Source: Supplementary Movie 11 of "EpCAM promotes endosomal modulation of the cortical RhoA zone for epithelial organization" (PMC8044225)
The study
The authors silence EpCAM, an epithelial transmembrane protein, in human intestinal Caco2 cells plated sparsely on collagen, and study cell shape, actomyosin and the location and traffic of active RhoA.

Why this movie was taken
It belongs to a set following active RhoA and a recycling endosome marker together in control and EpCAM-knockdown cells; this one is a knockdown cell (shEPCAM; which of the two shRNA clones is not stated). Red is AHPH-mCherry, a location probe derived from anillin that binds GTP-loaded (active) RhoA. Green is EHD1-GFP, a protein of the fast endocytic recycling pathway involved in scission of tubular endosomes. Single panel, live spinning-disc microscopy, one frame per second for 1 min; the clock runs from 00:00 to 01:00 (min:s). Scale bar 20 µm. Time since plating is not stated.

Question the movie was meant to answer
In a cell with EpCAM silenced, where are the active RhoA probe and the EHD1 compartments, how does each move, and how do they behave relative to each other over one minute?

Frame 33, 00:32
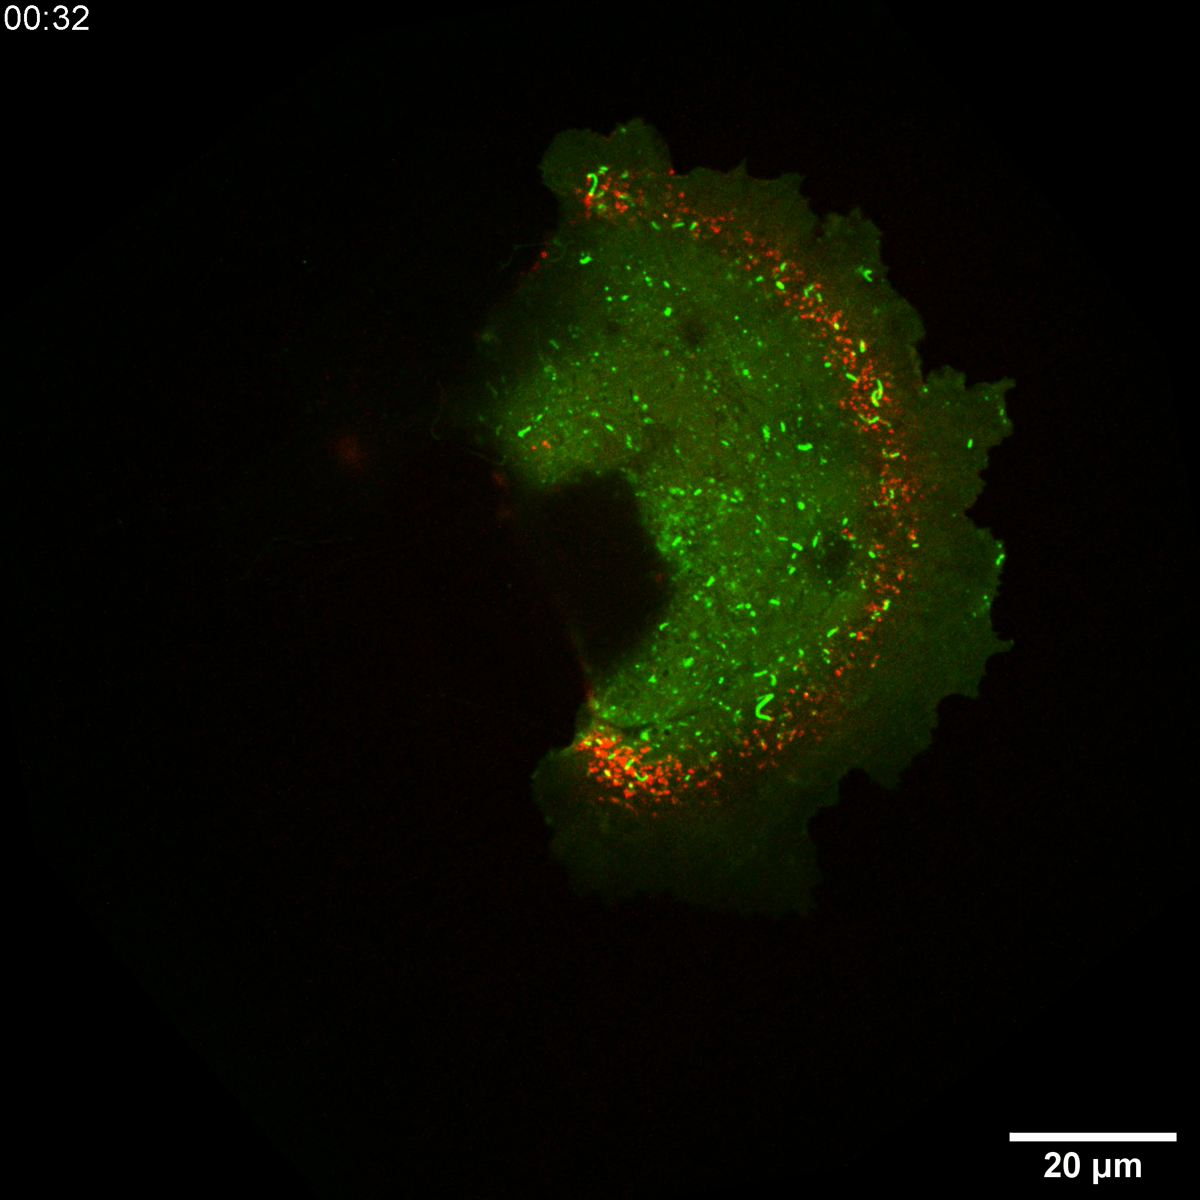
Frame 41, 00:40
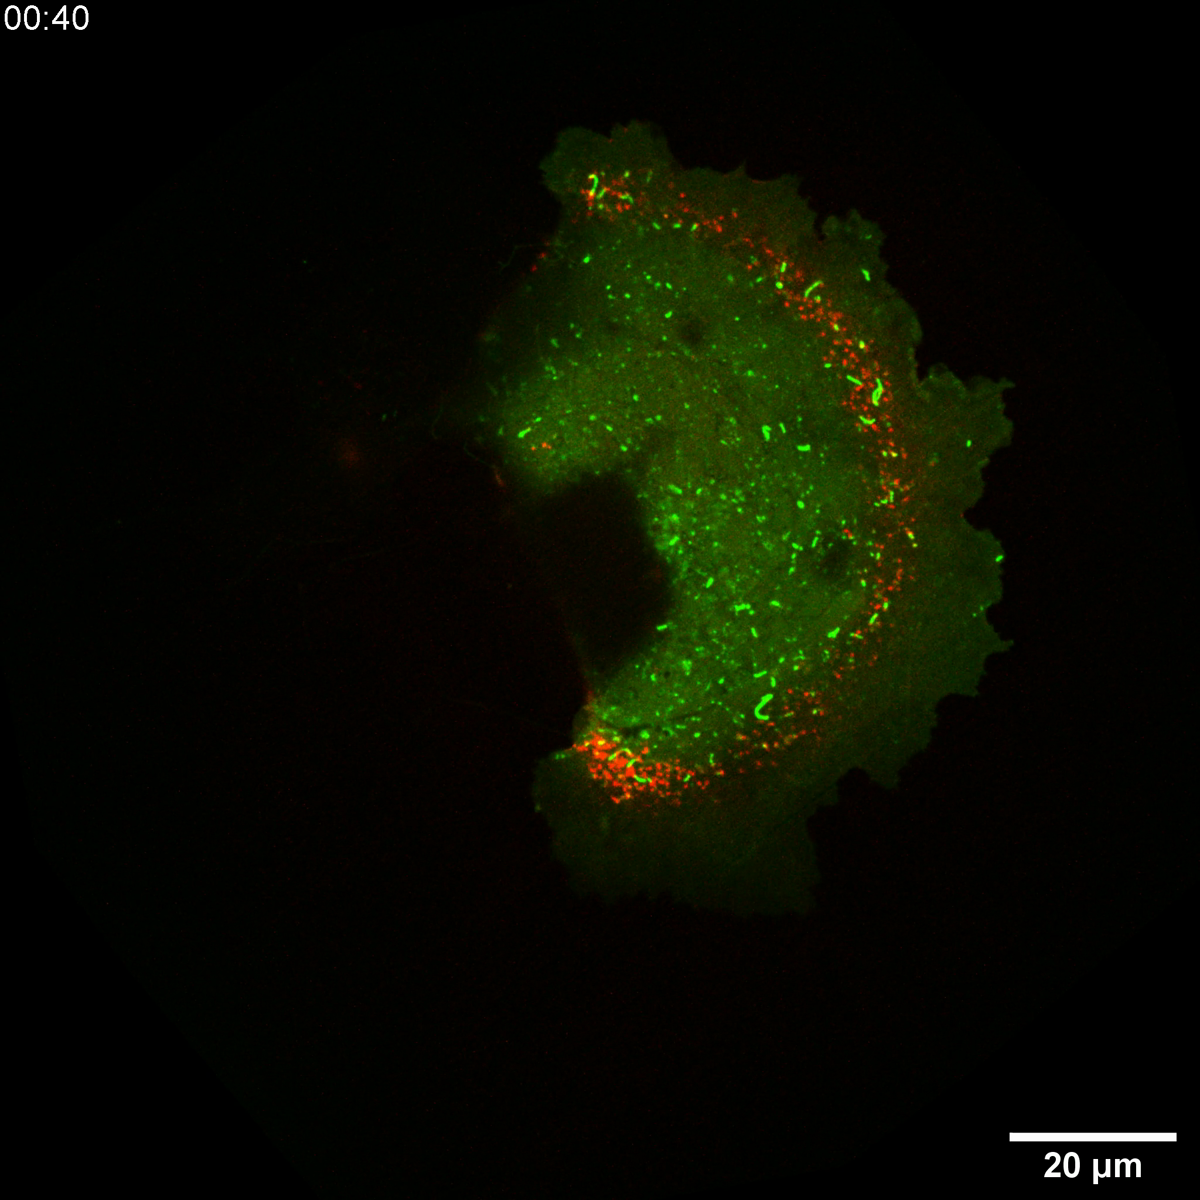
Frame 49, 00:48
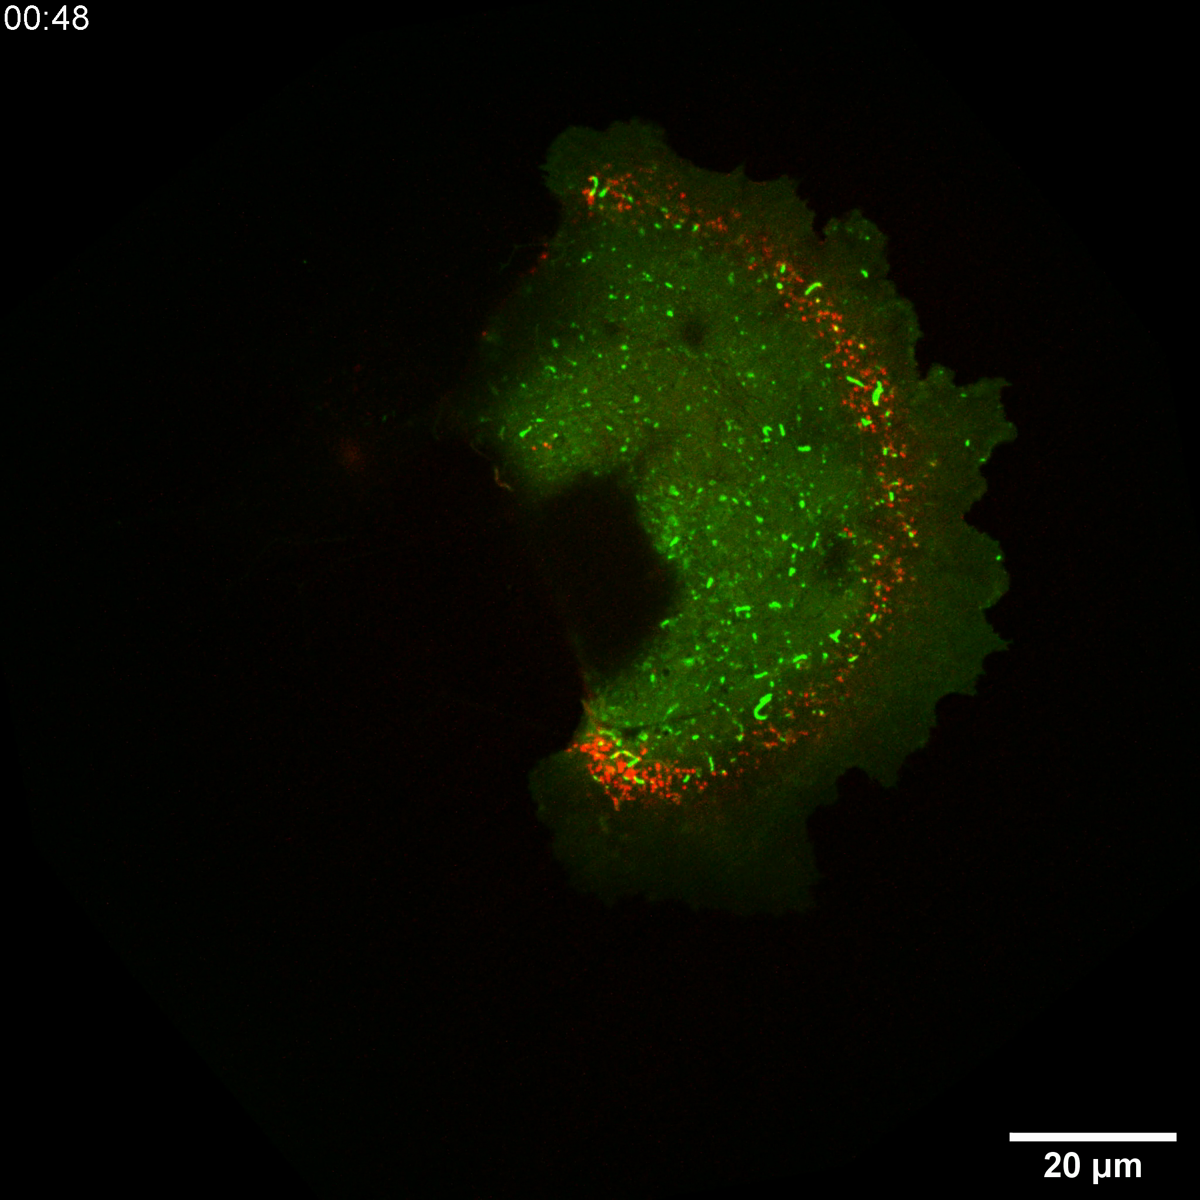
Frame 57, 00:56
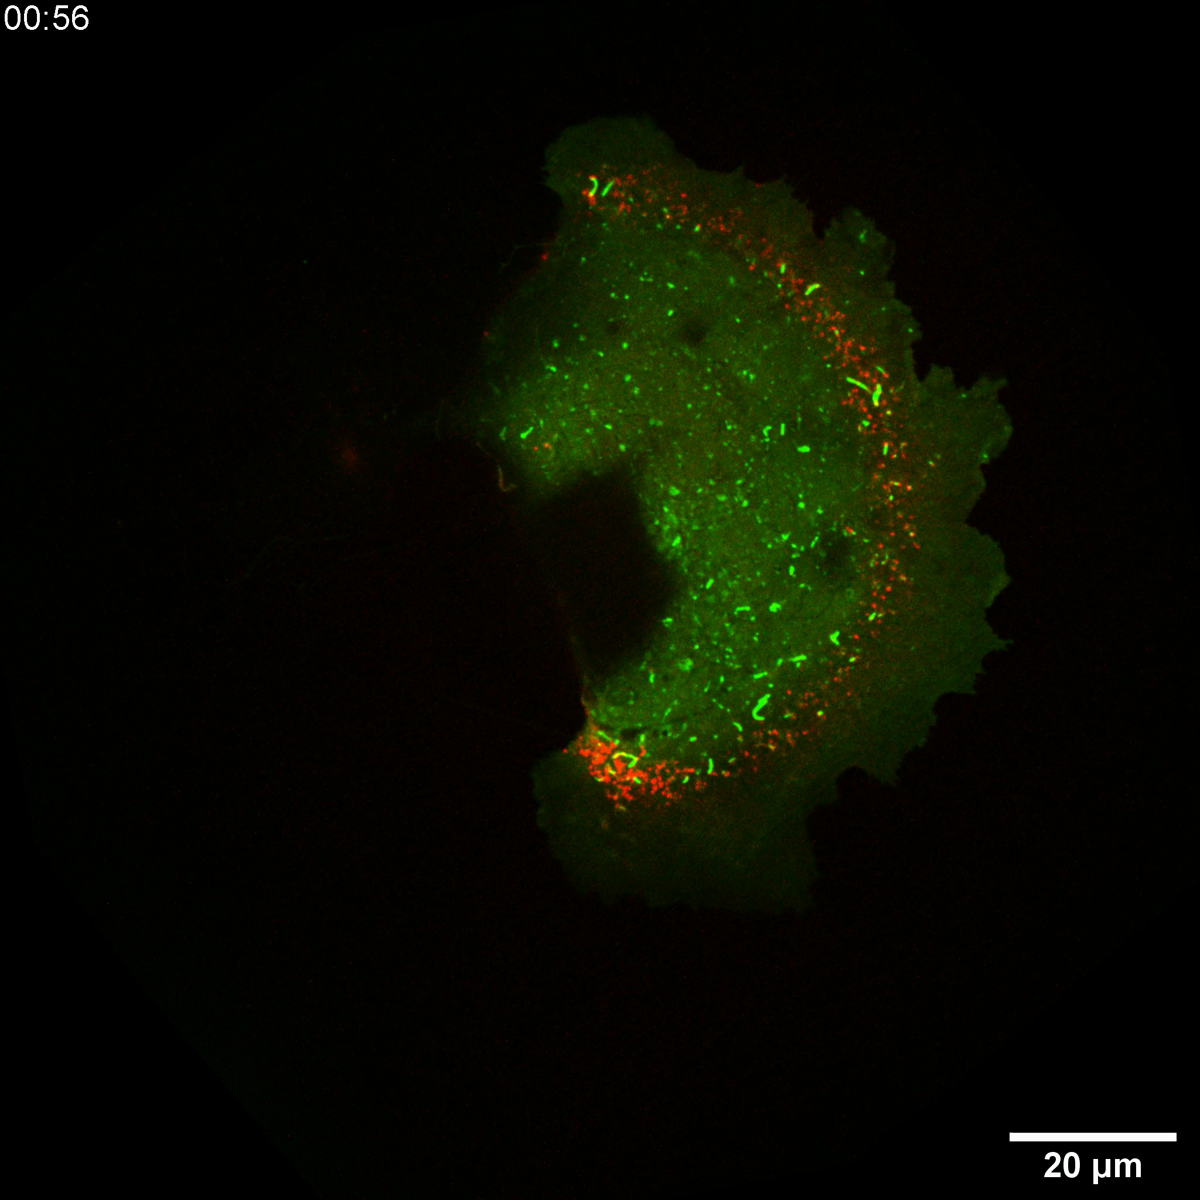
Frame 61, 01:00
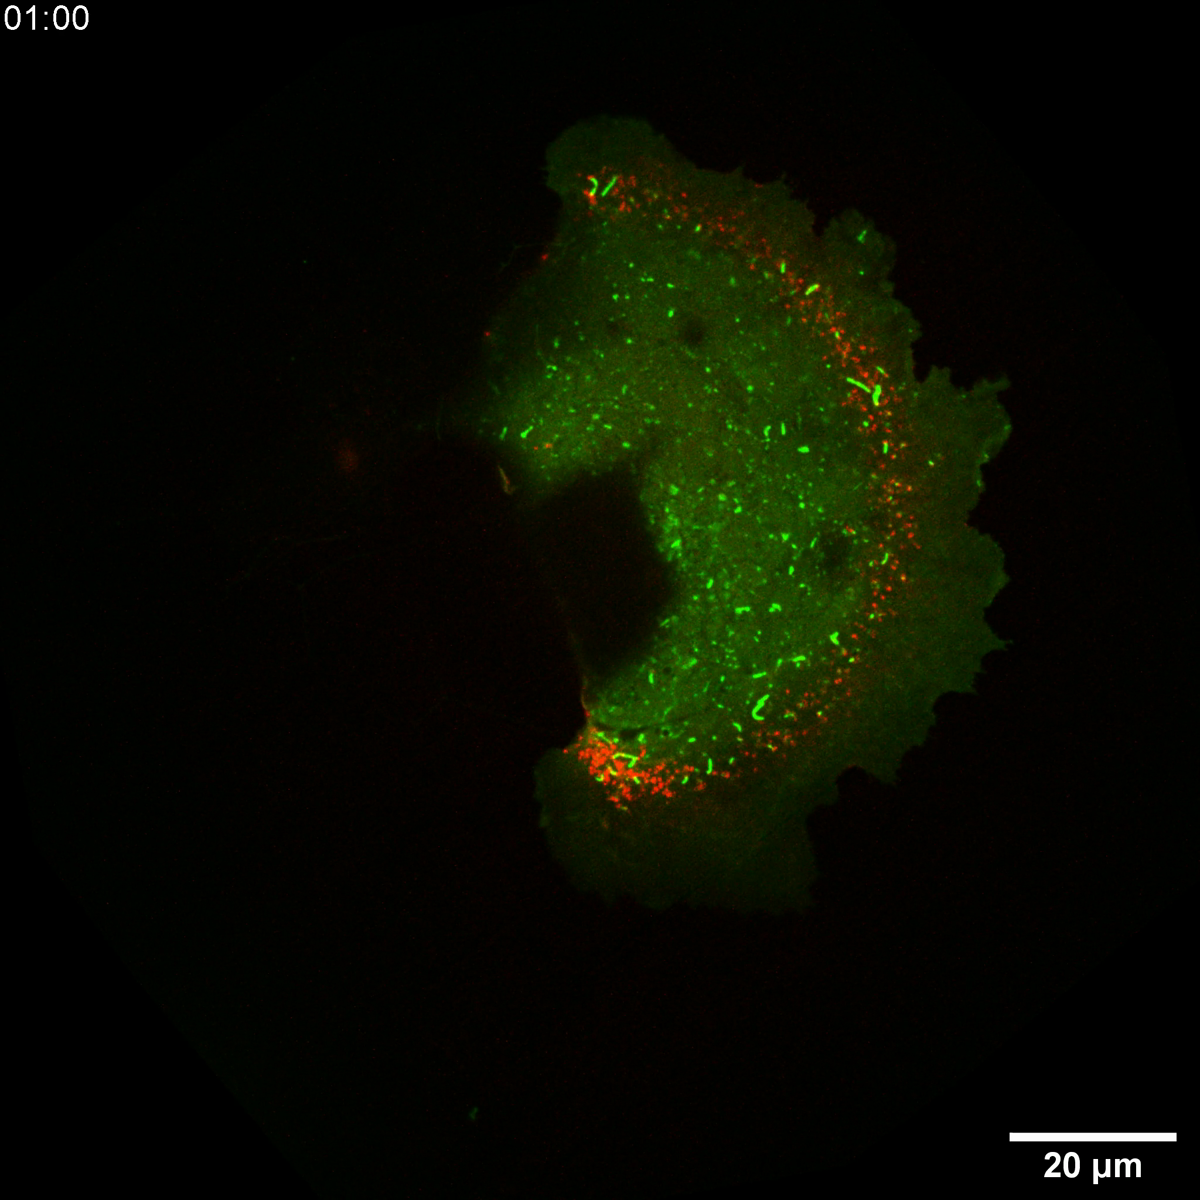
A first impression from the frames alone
EHD1 tubule lengthens along a faint AHPH streak already lying ahead of its tip, then stops just short of another tubule capped by AHPH. Seen: a faint AHPH streak runs ahead of the short tubule around 00:52; by 00:56 the tubule extends along it and almost reaches the hook, whose foot carries AHPH; at 01:00 a dimmer gap remains. Inference: active RhoA may mark the track, membrane or actin anchor along which the tubule is pulled, so probe before EHD1 would be the informative order. The event was seen once.

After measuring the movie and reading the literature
Active-RhoA spot travels with one growing tubule
In one EpCAM-silenced cell, a spot of the active-RhoA probe moved forward with the tip of one lengthening recycling tubule, and 11 of 15 lengthening tubules had more probe than expected beyond a growing end, but whether the probe drives growth or is a passenger was not tested.

Not tested here: a second knockdown cell with growing tubules, actin or microtubule markers, any perturbation, and a formal comparison with control. A test for AHPH preceding growth in time found no lead.

Epithelial cells recycle membrane through thin tubules marked by EHD1. The source paper argues that without EpCAM active RhoA is held in these compartments. The first reader saw one tubule lengthen along a faint streak of the active-RhoA probe AHPH and suggested that the probe marks a track.

The lengthening is real: about 1.8 to 3.3 um between frames 30 and 56, starting well before the reported frames. The streak needs correction. In this one tubule it is a bright spot that, in frames 42-52, stays 0.12-0.30 um in front of the tip and moves with it at about 0.06 um/s. It then fades and the tip passes it. The final dim gap is near resolution, and the tip faces the hook's shaft, not its AHPH-bearing foot. Bleed-through is about 9% and the channels are aligned.

Across the same cell, AHPH beyond the end beat 80% of displaced belt sites in 15 of 22 elongating, 7 of 27 still and 2 of 15 retreating end-windows; 11 of 15 elongating tracks did so at least once, 10 of 14 without the reported tubule. Shifting red in time removed most or all of the excess, and other thresholds, offsets and windows kept the ordering.

Several results cut the other way. Tubule ends taken together were not clearly enriched, and the growth split came after that test. Only 5 of 14 strongly extending windows showed AHPH leaving the old tip site and arriving at the new; in 4 of 14 it was already at the future site, including the reported tubule's first window. So a carried cap is shown for one tubule, and AHPH already lying ahead remains possible for others. Inward-facing ends were inconclusive. The control cell showed no clear effect, with few events. Caps in the knockdown close-up sit on still or shortening tubules, so a cap is not sufficient for growth.

The paper already prints capped tubules and long contact times (Fig 8e,f). I found no analysis of which end grows; Figs 7, 9 and the supplementary figure pages were read only as legends. The nearest other work links a Rho-GAP protein to EHD1 tubule vesiculation and RhoA to Golgi tubule elongation.

What is left is a modest, exploratory association in one cell. Whether active RhoA drives extension or is a passenger cannot be told here.

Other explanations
1. Growth toward or along AHPH already present (first reader's reading). For: 4 of 14 strongly extending windows had AHPH over 50 at the future tip site at the start, and the reported tubule's first window is one (98); a static spot lay on its path until about frame 37. Against: in frames 42-53 the spot moves with the tip, and no time lead was found. Likelihood 0.25; a mixture with carried caps is possible.

2. Passenger: an AHPH vesicle or domain transported with, or tethered to, the tubule, with RhoA activity playing no part in growth. For: co-movement; the authors treat AHPH spots as vesicles. Nothing here speaks against it and it cannot be separated from a causal cap. Likelihood 0.4.

3. Chance in a crowded belt or dependent windows. For: one cell, few tracks, several windows per track, post hoc split. Against: displaced-site, time-shift, still and retreating comparisons. Likelihood 0.2.

4. Bleed-through or sequential exposure. Bleed-through is about 9% and cross-correlation peaks at zero shift; at 0.06 um/s a lag of up to 1 s gives at most about 0.06 um against 0.12-0.30 um. Likelihood under 0.05. Video colour compression was not measured separately.

5. Belt geometry: outward ends meet more red. High-pass red and displaced sites reduce it, but the effect is clear only for outward ends (13 windows, 8 tracks; inward 7 windows, 6 tracks). Likelihood as full cause 0.15.

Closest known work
Nearest: PMC8044225 (source; text passages, Discussion, Figs 6 and 8 opened). Same cells, probes, capped tubules and contact time. Left as new: the link between AHPH at an end and lengthening of that end (11 of 15 tracks, one cell), and one cap followed moving with a tip.

PMC4214196 (passages opened): GRAF1, a Rho-GAP protein, complexes with MICAL-L1 and EHD1; its GAP domain is needed to vesiculate recycling tubules. Differs: fixed HeLa cells, fission not growth, no active-RhoA imaging; the GAP-dead mutant is described for Cdc42.

PMC6646525 (review, passages opened): RhoA/ROCK/PKD signalling tubulates Golgi and elongates tubules into dendrites; RhoB with Dia1 and mDia2 on endosomes; DLC3 on Rab8 tubules. Same: RhoA and tubule elongation. Differs: other organelles or RhoB, no tip cap.

PMC13282721 (EHD review, passages opened): EHD1 in fission, its loss lengthens tubules; no RhoA cap in the passages returned.

PMC8325962 (opened): tip search returned nothing usable.

PMC4894640 and PMC8113518: openings of abstracts only.

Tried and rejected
- Static end test ignoring growth: max end minus best of two rotated directions +7.4 (CI -3.6 to 18.9); mean end minus rotated mean +5.1 (-0.9 to 11.2); 22 clusters. Came out against a general end enrichment; the growth split is exploratory.
- General co-movement: 5 of 14 windows only, so claimed for one tubule.
- Time lead of AHPH: not found.
- Control Movie 9: elongating 3.1-7.3, still 1.4-3.9, retreating 3.3-4.9. In a check elongating 3.8 (CI -2.2 to 13.2, 13 windows). In a check its relative excess leaned positive (0.16, CI -0.01 to 0.37, 23 windows; 43% above zero). So a weaker effect in control is not excluded. Adding +35 to the sampled values was recovered (42.3), an arithmetic check only.
- Movie 12: 0-1 elongating windows of 64; could not be located in Movie 11 by template matching; shape tracking of its capped tubule failed after frame 25.
- Red time shift of +15 frames left a residue of 9.3, and 16.8 at window start.
- Ten-frame windows give only 7 elongating windows (33.8 against still 5.1), too few to weigh.
- Tubule length after frame 56 inflated by merging with the hook.
- A check gave no output; repeated as a check.
- Eight searches found no paper with an active-RhoA cap on a growing recycling tubule; open-access titles and abstracts only.

